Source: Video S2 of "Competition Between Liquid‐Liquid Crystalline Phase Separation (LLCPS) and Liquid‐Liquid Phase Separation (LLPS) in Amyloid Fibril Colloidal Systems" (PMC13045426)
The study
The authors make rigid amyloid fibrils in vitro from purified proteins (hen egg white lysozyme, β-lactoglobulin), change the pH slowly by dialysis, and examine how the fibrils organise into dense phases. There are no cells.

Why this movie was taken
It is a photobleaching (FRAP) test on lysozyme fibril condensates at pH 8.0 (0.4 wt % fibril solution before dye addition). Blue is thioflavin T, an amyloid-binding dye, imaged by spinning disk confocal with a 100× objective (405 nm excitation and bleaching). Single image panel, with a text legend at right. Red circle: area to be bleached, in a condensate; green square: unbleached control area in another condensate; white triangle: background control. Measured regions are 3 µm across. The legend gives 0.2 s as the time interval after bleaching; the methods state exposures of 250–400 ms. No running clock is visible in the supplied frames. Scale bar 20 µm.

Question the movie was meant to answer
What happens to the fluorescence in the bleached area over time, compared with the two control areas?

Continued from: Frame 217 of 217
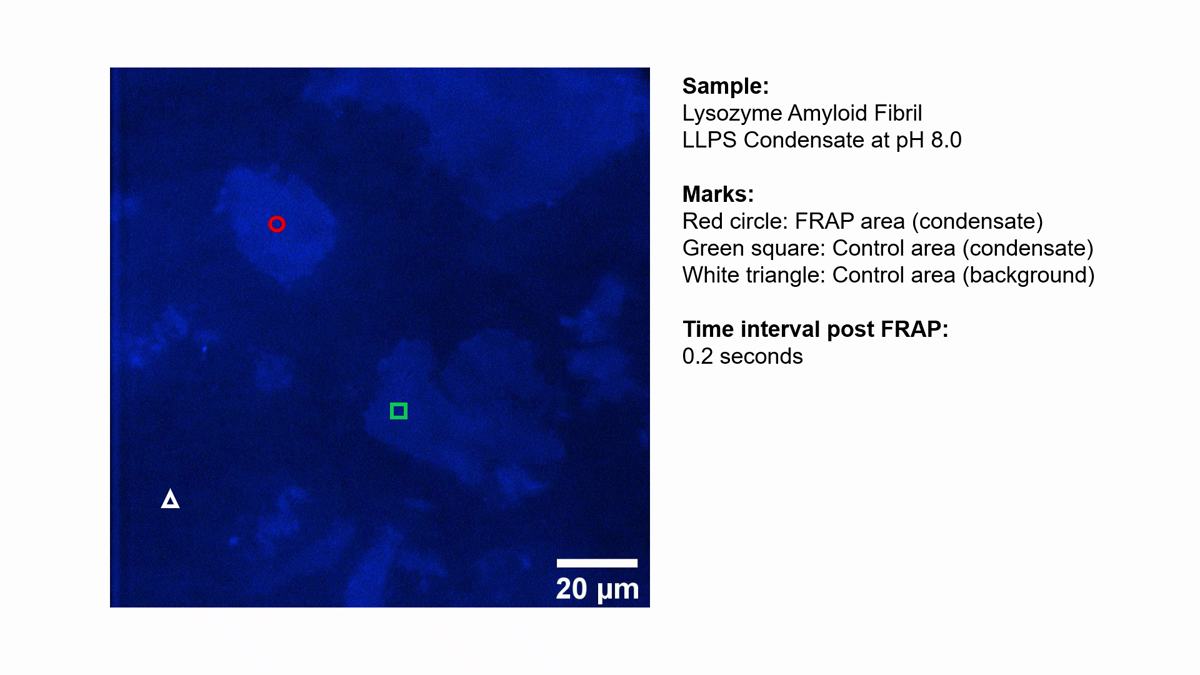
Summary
Lysozyme amyloid fibrils, stiff β-sheet rods, have gathered into dense, lobed condensates at pH 8.0, probably because they carry less repelling charge than in acid. Thioflavin T fluoresces when held on the fibrils, so a bleached patch refills if intact dye arrives, on moving fibrils or by unbinding and rebinding, or if dye leaves a temporary dark state. The 217 frames hold only 51 different images, each repeated about four times. Times assume the stated 0.2 s per image and are minimums if the 250–400 ms exposures set the pace.

For 11 images (about 2 s) the target was even. Its dye signal then fell between one image and the next (frame 45). The loss was nearly 30% at the spot, with a core about 11 µm wide and a shallow tail reaching the rims and nearby solution, while the outline stayed the same. About a quarter of the loss at the spot returned within roughly 2 s (time constant near 1 s), and the level then stayed flat to the last new image (frame 214), about 7.8 s after bleaching. Both condensates kept their lobes. The fibrils therefore probably mixed little over these seconds, with most dye bound tightly or recaptured locally.

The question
The bleached area lost fluorescence abruptly, to about 0.71 of its starting level relative to the control condensate (frame 45). It rose to about 0.79 by frame 88 and stayed there, at 0.79 over frames 175–214. Measured above the background, it fell to about a third and recovered to about half. The control condensate and distant background showed no matching loss and no sustained decline, only shared flicker of about 5%.

The bright, even target in frame 217 is not recovery. It repeats frame 1 with the same noise, so the movie has looped. Whether fibrils or dye moved in the early partial return cannot be told from this dye alone, and 8 s is too short to exclude slower recovery.

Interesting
1. The early return was similar everywhere: about a quarter of the loss at the spot and a third or more farther out, including the nearby solution. The target's total rose, so dye was not just mixing within it. Free dye rebinding from outside, or thioflavin T leaving a dark state that 405 nm light can reverse (PMC11299178), would do this. I am confident of the pattern but not the cause. Bleaching an entire isolated or chemically fixed condensate, at several imaging intensities, would help separate them.

2. The paper's other movie, of lysozyme fibril tactoids at pH 2.0, was bleached more deeply and recovered more: about 60% of the loss in 8 s and over 80% in 30 s, again nearly evenly. Dye exchange or dark-state return may therefore be more complete there, but dye load, bleach depth and sampling (2 s) may differ. Matching these at both pH values, with fibrils covalently labelled in a second colour, would test whether the fibrils themselves are slower at pH 8.0.

3. The dye deficit spread well beyond the 3 µm target, centred on it and slightly deeper on one side. Spread or scattered bleaching light is likelier than fast early exchange, since the core then kept its width. I am moderately sure; bleaching a fixed condensate would show the zone without fibril movement.

4. The condensates stayed lobed, and a cleft in the control condensate stayed open. Entangled or attracting rods may relax very slowly, or adhesion to glass may pin the edges. I am sure of the shapes but not the cause. Passivated glass, z-stacks, hours-long imaging and bead microrheology would help separate these.

